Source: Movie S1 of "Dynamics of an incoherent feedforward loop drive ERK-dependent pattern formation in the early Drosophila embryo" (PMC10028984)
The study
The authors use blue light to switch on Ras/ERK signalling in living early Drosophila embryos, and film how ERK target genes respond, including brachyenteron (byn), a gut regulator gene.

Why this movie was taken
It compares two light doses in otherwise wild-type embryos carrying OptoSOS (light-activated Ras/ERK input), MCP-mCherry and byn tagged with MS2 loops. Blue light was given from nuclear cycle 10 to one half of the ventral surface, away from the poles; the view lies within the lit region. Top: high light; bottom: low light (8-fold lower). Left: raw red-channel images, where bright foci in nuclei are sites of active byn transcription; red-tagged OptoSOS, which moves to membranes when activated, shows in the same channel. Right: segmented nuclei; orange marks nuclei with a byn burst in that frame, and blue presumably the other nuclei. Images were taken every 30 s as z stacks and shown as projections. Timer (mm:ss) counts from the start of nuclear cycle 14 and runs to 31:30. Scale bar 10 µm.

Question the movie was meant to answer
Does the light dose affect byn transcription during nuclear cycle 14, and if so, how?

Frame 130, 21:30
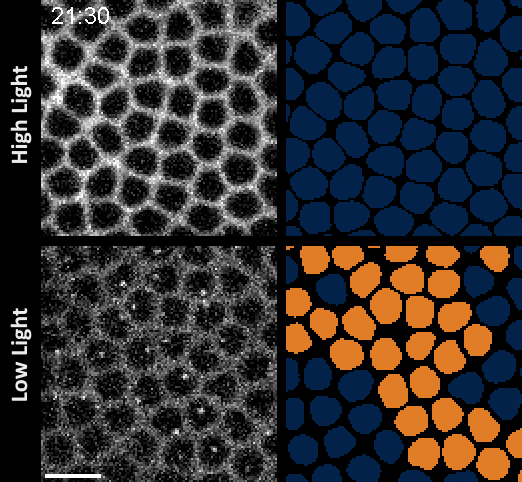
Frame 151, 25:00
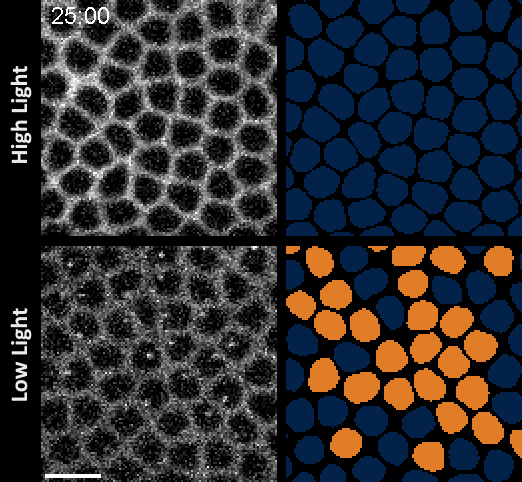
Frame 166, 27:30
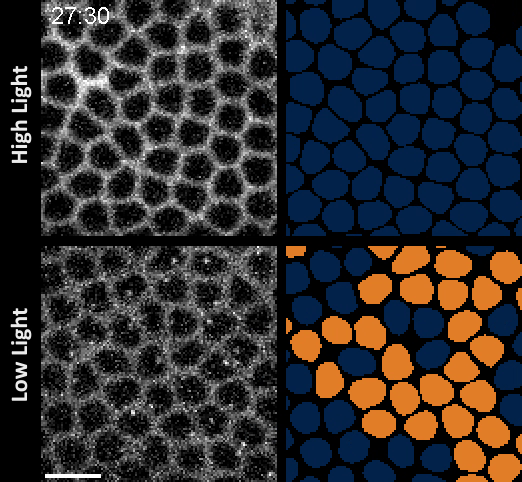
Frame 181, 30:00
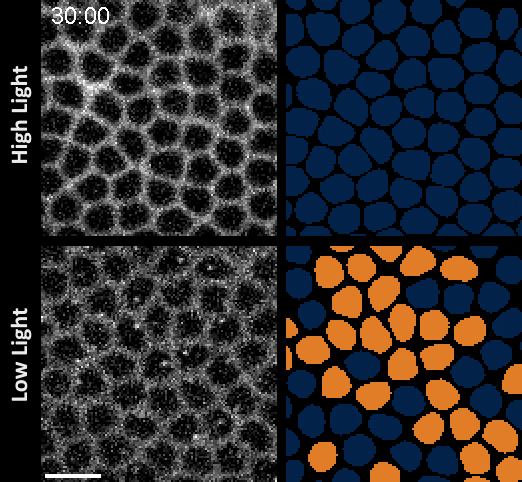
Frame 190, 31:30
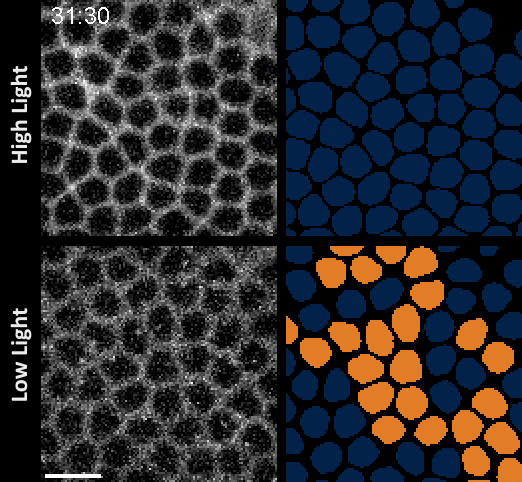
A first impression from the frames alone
Under weak, nominally uniform input, byn activity narrows to a diagonal band with silence on both sides. Seen: by 21:30 active nuclei form a band across the field. The right flank, which fired first and was almost fully active until about 13:30, is mostly silent, and the opposite lower-left corner is mostly silent throughout. The flank recovers only briefly near 26:00. Inference: this may be a band-pass readout inside one embryo, in which the flank with highest effective input switches on early and then shuts off as the high-light embryo does, while the far corner barely reaches the activation threshold. That would recreate a byn-like stripe without a Torso gradient, and would be an internal replicate of the dose effect. Positional repressors unrelated to ERK could also cause it.

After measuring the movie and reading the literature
Weak signal: gut gene partly fades at edge
In one weakly stimulated fly embryo, the gut gene byn switches on earliest at one side of the view and later partly fades there, while a diagonal middle zone stays active and the opposite corner stays weak; the cause is untested.

The claim that byn narrows to a band rests on one embryo, and the tests that would establish its cause (Hkb and ERK measured in that embryo, and replicates) cannot be run from these files. The one per-nucleus test I could run, whether nuclei that start early also stop early, came out against the band-pass reading.

What is seen: following 48 nuclei, activity at 7-14 min rises smoothly from the lower-left corner (.17 of time points on) to the upper-right side (.85). After 19.5 min the upper-right end is at .50 and then .43, the middle near .75 and the lower left near .25. Seven of 10 top-quintile nuclei fell and three rose. The hump remains when edge-touching frames are removed, but the slope of the loss against position does not reach significance, and of three top-quintile nuclei that never touched the edge only one fell. Raw foci show the upper-right dip but not, significantly, the lower-left one. In the rightmost strip 8 of 9 nuclei fell, yet by the last six minutes its average no longer differs clearly from the rest. So the flank is reduced, not silent.

What is inferred: ERK activity is probably not uniform within the lit area. The authors' ERK sensor rises across the lit half under low light (Fig S5C), and Fig S4D shows an oblique low-light byn domain. The circuit can turn such a slope into a band: in S5 byn is lost on the lit side and kept at a distance. Low light can induce the repressor hkb, in 4 of 7 embryos. That Hkb rises at this flank is untested.

Further evidence against: the red membrane signal does not predict the loss, though it is barely detectable at this dose; light and OptoSOS recruitment fall mildly towards the far lit side; in the high-light embryo the upper side stops first but did not start first, leaving room for a positional cue. Drift towards the field edge could also contribute, although contrast is kept and S3 drifts similarly with no flank loss.

The nearest paper is the source itself, which notes low-light spatial variability and reports the stripe at a high-light boundary. Only late partial narrowing inside one low-light field is left as new: a small, possible extension of a known rule.

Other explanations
1. Positional regulator or timing not set by ERK dose, about 25%. For: the upper-right side also shuts off earlier in the high-light embryo (offset vs axis at 30-60 degrees rho -.46 to -.57), where onset runs along another axis; authors report variable anterior extent under low light. Against: pulse-lit S3 has no spatial trend, though its window may be placed differently. Not tested: embryo axes are not marked in S1.
2. Curvature, focus or field-edge loss, about 25%. For: nuclei drift about +36 px right; top-bin area falls 691 to 595 then 639; many dropping nuclei touch the edge late; 2 of 3 never-edge nuclei rose. Against: the second-highest bin also shrinks (705 to 639) without losing activity, and nucleus-cytoplasm contrast is kept at the flank (61.6, 62.4, against 59-66 elsewhere); 37,186 drops without touching the edge; S3 drifts +32 px without flank loss.
3. Earlier local cycle start with fixed burst duration, about 5%. For: upper right is segmented first (mean time point 1.4 vs 6.2, about 2.4 min). Against: onset does not predict late activity.
4. Chance bursting, about 5%: permutations argue against, but one embryo with spatially correlated nuclei.

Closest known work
PMC10028984 (source, opened): nearest. Same gene, circuit and embryos; transient byn at high ERK, sustained at low ERK, byn stripe beside a high-light boundary. Left as new: only the late partial narrowing inside one low-light field.
PMC13252119 (opened, passages): low-dose and global OptoSOS, Tll/Giant network, Abd-B stripe; different gene.
PMC3038866 (abstract opening only, not opened): theory of feedforward loops making one stripe at intermediate input.
PMC10482391 (published version of the source): not in the open collection, so unchecked. Keenan et al. 2022, cited by the source for endogenous byn dynamics: not opened.

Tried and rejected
Local red OptoSOS/MCP signal as predictor of shut-off: none found, but insensitive at low light. First raw spot score (maximum minus median) failed in the high-light panel (AUC .38, probably membrane bleed-in), so only the filtered score in low light is used. Early onset as predictor of early offset or late loss: not found in low light, nor significantly in high light (rho -.24, p=.09). Low-light hkb in S2: raw frames by eye only, no band could be judged.

